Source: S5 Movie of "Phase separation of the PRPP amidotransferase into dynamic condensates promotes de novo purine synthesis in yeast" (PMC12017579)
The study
The authors film living Saccharomyces cerevisiae cells to ask where Ade4, the enzyme for the first step of de novo purine synthesis, is located, and whether this depends on purine bases such as adenine in the medium.

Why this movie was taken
It is a control for movies in which adenine is added to the cells. Cells carry Ade4 tagged at its chromosomal gene with the fluorescent protein mNeonGreen (Ade4-mNG). They were grown without adenine, and sterile water was added in place of adenine at t = 0 min. There is one panel. The colours are not explained in the caption; magenta is probably Ade4-mNG and cyan probably the transmitted-light image showing cell outlines. Fluorescence is, unless otherwise noted, a maximum projection of 11 planes 0.5 µm apart. The printed clock, apparently in minutes, runs from -3 to 19 over 12 frames, about 2 min apart if evenly spaced. Scale bar 5 µm.

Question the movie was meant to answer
What does the Ade4-mNG signal look like in the cells before and after water is added, and does its distribution change over time?

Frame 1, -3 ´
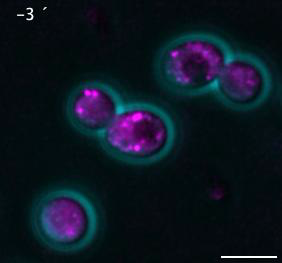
These budding yeast cells must build their own purines, because their medium contains no adenine. Ade4 commits the pathway: it transfers an amino group from glutamine onto PRPP, giving phosphoribosylamine, from which IMP and then AMP and GMP are made. Purine nucleotides are known to feed back and inhibit Ade4. When adenine is supplied, cells import it and Apt1 salvages it to AMP, using PRPP and reducing the need for Ade4. The study asks whether Ade4's location follows this demand; here water replaces adenine, so any change should reflect handling, imaging or time rather than purines.

Three minutes before addition, Ade4-mNG is already partly gathered into cytoplasmic assemblies, over a dispersed pool that fills the rest of the cytoplasm. The central budded pair carries the brightest foci, several near the cell edge in both mother and large bud. The other pair holds mostly fine, dimmer particles, and the lone unbudded cell is largely diffuse with a few weak spots, so assembly varies between cells. In both mothers the protein is excluded from a rounded compartment, probably the vacuole. The foci are probably reversible enzyme condensates, but one frame cannot exclude stable aggregates, and projection may merge neighbouring particles.

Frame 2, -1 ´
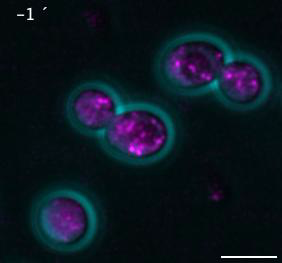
The Ade4 assemblies are mobile or turning over within two minutes, before anything is added, while the cells themselves stay in place and keep their shape. In the central pair, the bud's foci along its outer edge are gone and a cluster now sits on the side facing the mother. The mother has lost its large focus at one edge, while the opposite edge, which held one bright focus, now holds several. The other pair's Ade4-mNG looks more punctate, especially in the bud, and the unbudded cell remains mostly diffuse.

Motion alone could explain most of this. In the study's one-second, single-plane movie of Ade4-mNG foci, their arrangement is largely lost within about five seconds, so two minutes is far too long to follow individual foci; dissolution and reassembly could still contribute. This argues against general fixed anchoring but does not exclude mobile, stable aggregates. The focus overlying the second mother's vacuole probably lies above or below it, flattened by projection. A weaker focus beside her neck, already faintly present at -3 minutes, is an exception that occupies the same spot. Such rearrangement is baseline behaviour against which the water addition must be judged.

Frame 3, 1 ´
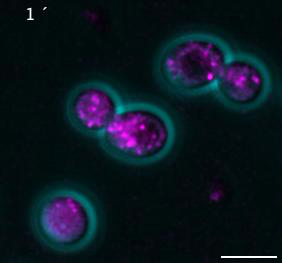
Ade4 stays assembled through the water addition, but one minute is too early to be informative: in the study's adenine movie the cells also keep all their foci at this point. Both budded pairs keep bright foci over a dispersed pool, and no cell visibly swells or shrinks (outlines hold to about 1%), so any dilution was osmotically mild.

The assemblies keep rearranging much as they did before the addition. In the central mother, the crowd at the cell edge has given way to bright clusters in the cytoplasm between the vacuole and the bud neck, while the bud's cluster has been replaced by foci spread through the bud. The second mother's vacuole region is now clear, as expected if the earlier overlying focus was above or below it and moved off. The focus beside her neck is not new: a weaker one sat in the same place at -3 and -1 minutes and has now roughly doubled in contrast, through growth, merging or better focus. The unbudded cell remains mostly diffuse, with a few small foci along one edge, so cell-to-cell differences persist.

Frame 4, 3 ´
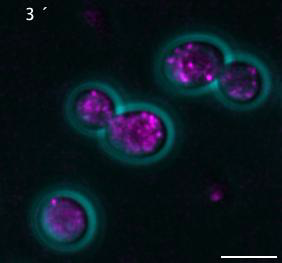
Ade4 remains assembled three minutes after the water, so handling and mild dilution have not promptly dispersed it. This does not yet separate water from adenine, because in the study's adenine movie foci also persist at three minutes. The assemblies keep redistributing within each cell. In the central mother, the bright clusters near the bud neck have given way to many foci crowding the opposite end, where the signal-poor vacuole region lay. The vacuole may have shifted and displaced cytoplasm, or foci may now lie above or below it. The second mother also has foci over its formerly clear vacuole region.

Not every focus wanders equally: the one beside the second mother's neck is again in the same place, as at every time point so far, perhaps the same particle temporarily confined, although a replacement cannot be excluded. That pair's bud has dimmed by about a third, below its earlier range, in its dispersed pool as well as its foci. Its mother has not dimmed, so bleaching is unlikely, and the fall in the pool means that foci dissolving locally cannot be the whole explanation. The unbudded cell stays mostly diffuse, now with one distinct peripheral focus.

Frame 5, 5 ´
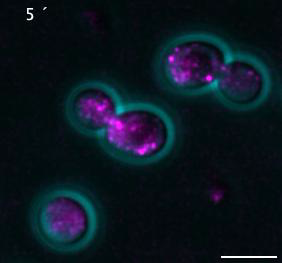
Ade4 remains assembled five minutes after the water, with no uniform dispersal. Purine demand has presumably not changed, but cells given adenine in the study's companion movie also still hold most of their foci at five minutes, so the test is yet to come. In the central mother, the foci crowding the end away from the bud are gone and that region is signal-poor again, while bright clusters lie at the neck and along one side. This quick return favours a persistent vacuole with foci passing above or below it, or shifting around it, over lasting displacement. Ade4-mNG now also spans the neck, suggesting that mother and bud still share cytoplasm, although blur from adjacent clusters could bridge a closed neck.

The second mother keeps the focus beside her neck, in place since the first frame. Her bud is nearly diffuse and its projected signal is about half its starting level. Neighbouring cells have not dimmed as much, so bleaching alone does not explain this; because the dispersed pool fell too, local disassembly is not enough either. A small focus lies at this pair's neck, so some Ade4 may pass between the cells, although its direction is unknown. The unbudded cell has lost its peripheral focus.

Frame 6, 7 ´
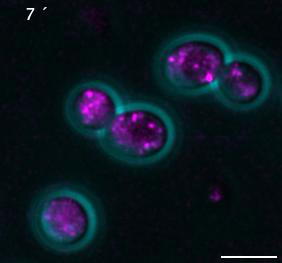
Ade4 assemblies persist seven minutes after the water, the first time point at which adenine would be expected to show: in the study's adenine movie, foci in twelve cells fall by more than half between five and seven minutes. Here no such shared loss occurs, and a local loss has partly reversed. The second pair's bud, nearly diffuse at 5 minutes, again holds a cluster near the neck and another patch at its far side, though its total signal stays below the starting level. This recovery further argues against bleaching. Reassembly from the dispersed pool is possible, but existing particles may have gathered, entered from the mother or come back into the imaged depth.

In the central mother, the foci now surround a signal-poor centre, which supports a persistent vacuole confining Ade4 to the cytoplasm around it. The bright signal that spanned the neck is gone while the bud carries strong foci. Particles may have moved away from the neck, but this does not show passage into the bud or closure of the neck. The second mother keeps the focus beside her neck, and a site at her opposite edge has also been occupied since 1 minute; because foci can travel within seconds, an occupied site need not mean one confined particle. The unbudded cell stays mostly diffuse.

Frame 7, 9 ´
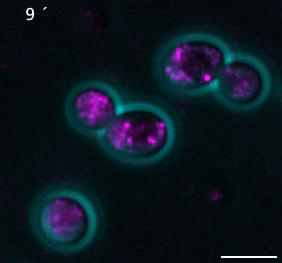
Ade4 remains assembled nine minutes after the water, when nearly all foci have gone from cells given adenine in the study's companion movie, so persistence here now distinguishes water from adenine. The assemblies in both mothers lie mostly in the cytoplasm around a signal-poor centre. In the second mother, the focus overlying that centre is gone and Ade4-mNG is concentrated at the end away from the bud. In the central mother, the edge nearest the second pair has emptied, while discrete bright foci flank the centre on both sides. This fits particles moving around a large, probably vacuolar compartment, although some may have dissolved and re-formed.

The second mother's neck-side focus, now compact and round, has been at its site at every time point, which favours a confined particle over chance visits. At her opposite edge the signal has rearranged into two patches, so that site does not hold a stable focus. The second bud's clusters have weakened again, showing fluctuation on top of its lasting dimming. The central bud stays bright but its foci are less distinct, possibly from partial dispersal or blurring by motion.

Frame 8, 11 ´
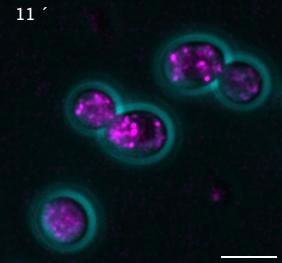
Ade4 remains assembled eleven minutes after the water, by which time foci have essentially disappeared from all cells in the study's adenine movie; material that looked blurred two minutes ago is again gathered into compact foci here. In the second mother, the two broad patches at the end away from the bud have given way to discrete spots, and the central bud's indistinct signal has sharpened into foci along its outer edge. This could be condensation from the dispersed pool, or particles slowing or moving apart enough to be resolved; either way, the bud's blurring was not the start of lasting dispersal.

In the central mother, Ade4-mNG is now concentrated between the bud neck and the signal-poor, probably vacuolar region. The bright focus at the far lower side is gone, while one near the far upper edge remains in place. The second mother's neck-side focus has now been seen at all eight time points, although it was weaker before the water, and another focus again overlies her centre. Her bud is dim and nearly diffuse, and the unbudded cell stays finely granular, so the differences between cells persist.

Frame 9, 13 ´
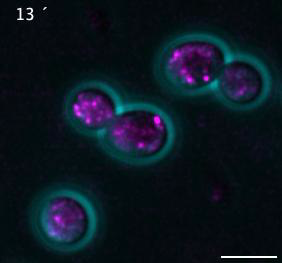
Ade4 assemblies thin out sharply in one cell while persisting in its neighbours, so this looks like local turnover or movement rather than a response to water. In the central mother, the dense foci between neck and vacuolar region have given way to weak, mostly diffuse signal at about half the brightness. The focus near the far upper edge is larger and brighter, and one other remains on the lower side. The cluster may have partly dissolved, some material may have joined the upper-edge focus, or particles may have dispersed or left the imaged depth. A maximum projection dims spread-out protein, so the lost brightness need not mean lost Ade4. Its bud still holds distinct foci and has not dimmed much, arguing against general bleaching or a shared trigger.

In the second mother, the overlying focus has gone and Ade4-mNG again surrounds a signal-poor centre. The focus at her neck-side site persists as a compact, bright spot. Her bud stays dim; the unbudded cell now shows one brighter focus.

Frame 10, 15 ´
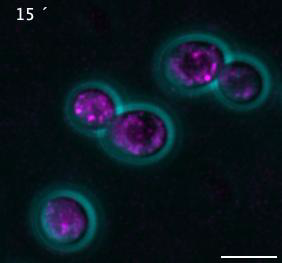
Ade4 in the central mother has now lost its remaining bright assemblies and lies mostly as a dispersed, finely granular pool around the probable vacuole. The large focus near the far upper edge and the one on the lower side are both gone, while the surrounding cytoplasm looks more evenly filled and somewhat brighter. Dissolution of condensates into the dispersed pool fits this well, although particles breaking up or blurring as they move could look similar. The upper-edge focus was therefore not a lasting collecting site.

This is still not a shared response to water, because the attached bud keeps compact, bright foci. In the second mother, Ade4-mNG foci have faded at the end away from the bud, while the neck-side focus persists with an elongated patch beside it, so redistribution toward the neck or local turnover is possible. Its bud stays dim, and the unbudded cell keeps one modest focus. Adenine-free cells can evidently lose foci individually, so only a coordinated loss would point to adenine.

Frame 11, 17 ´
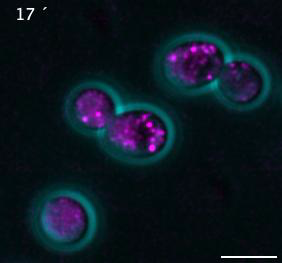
Bright Ade4 assemblies have reappeared in the central mother, which two minutes ago held mostly dispersed, weakly granular protein. Compact, bright foci now crowd the end away from the bud. Movement around the vacuole cannot by itself explain this, because no bright foci were visible anywhere in this mother at 15 minutes while her neighbours' foci were sharp. Reversible condensation fits well, although clustering of small particles, entry from the bud, or foci missed as they moved during imaging could contribute. The cytoplasm outside the foci has not dimmed overall, so visible depletion of the dispersed pool does not support or date the assembly.

The attached bud keeps two distinct foci in an otherwise smoother pool. Passage into the mother cannot be excluded: her new foci lie far from the neck, but such particles can cross a cell well within two minutes. In the second mother, Ade4-mNG foci appear along the upper side and at the end away from the bud as the elongated neck-side patch disappears; the long-lived focus there remains but is weaker. Her bud holds only faint specks, and the unbudded cell has lost its focus. With gains and losses in different cells, no shared response to water is evident at 17 minutes.

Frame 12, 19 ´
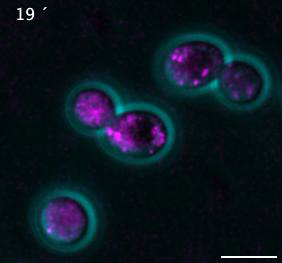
Ade4 is still assembled nineteen minutes after the water, so these purine-synthesising cells end the movie without a coordinated loss of foci: the five cells together show 17 to 19 distinct foci before the water and 21 now. In the central mother, bright foci have returned beside the neck, while those at the opposite end are now a tight cluster without the large round focus below it; the signal-poor, probably vacuolar region between them is clearer. Because bright foci were already present at 17 minutes, this latest change needs only movement around the vacuole, although turnover could contribute.

Her bud's two compact foci have become a broad patch, through dispersal, clustering of small particles or motion blur. The second mother has lost her upper-side foci and gained others along the lower edge. Her neck-side site is empty for the first time; the nearest focus is elongated and lies about half a micrometre away, so the particle may have moved or been replaced. Her bud keeps weak patches, and the unbudded cell gains a peripheral focus. Water thus leaves local fluctuation intact, the baseline for judging adenine.

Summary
In adenine-free medium, yeast must make their own purines, and Ade4 catalyses the first committed step. Throughout the movie Ade4-mNG forms cytoplasmic foci over a dispersed pool, often surrounding a signal-poor, probably vacuolar compartment in both mothers. Foci already rearrange between -3 and -1 min; they remain from 1 through 19 min, with no visible swelling or shrinkage of cells. The five cells together hold 17 to 19 distinct foci before the water and 19 to 30 after it. The central mother's foci crowd the end away from the bud at 3 min and flank the probable vacuole at 9. They thin at 13 and look mostly dispersed at 15, while her bud keeps bright foci; they reappear at 17 and lie at both ends by 19. The second pair's bud loses about half its signal by 5 min, partly recovers at 7, then stays dim. The unbudded cell remains largely diffuse with occasional foci. In the study's one-second movie, foci rearrange within seconds, so movement could explain most changes here; the loss and return at 15 to 17 min is the best case for reversible assembly.

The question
Ade4-mNG is punctate over a diffuse background before water (-3, -1 min) and stays so afterwards (1 to 19 min). Its distribution changes continually within each cell, but no coordinated, lasting loss of foci follows the addition. For these few cells the movie answers clearly at the qualitative level, above all from 9 to 19 min. In the study's adenine movie most foci survive to 5 min, fewer than half remain at 7 and almost none from 11, so earlier frames cannot tell water from adenine. The second water control also keeps its foci to the end. The loss at 13 to 15 min in the central mother is the largest exception, but it is local and reversed by 17. The movie only partly explains the fluctuations, because two-minute projections cannot follow single foci. It serves as a baseline for adenine but cannot itself show an adenine effect.

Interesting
First, a focus occupies the second mother's neck side from -3 to 17 min, weak before the water and bright afterwards, while neighbouring foci rearrange; at 19 the nearest focus is elongated and displaced. No other site within the cells is filled in more than about half the frames, so chance visits are unlikely. It may be confined by the vacuole, another organelle or the neck. I am fairly sure of the occupied site, but unsure it is one particle. Rapid three-dimensional tracking with organelle markers, plus photobleaching, would test this.

Second, assembly differs between cells: the unbudded cell stays mostly diffuse, and the second bud becomes dimmer than its mother in both foci and dispersed pool. Her signal does not fall, so bleaching is an unlikely cause; exchange through the neck, vacuole expansion or a change in imaged depth might contribute. Ade4 concentration, purine state or cell-cycle stage might also differ. The difference is clear, its cause speculative. Summed intensities in many cells with vacuole and cell-cycle markers would help.

Third, the central mother nearly loses her foci while her bud keeps them, suggesting local control of assembly across the neck. Her focus contrast at 15 min is less than half that at most other times and close to that of cells dissolved by adenine. I have moderate confidence in dissolution but low confidence in local control, since material may also cross the neck. Faster volumetric imaging and photobleaching across the neck would test this.

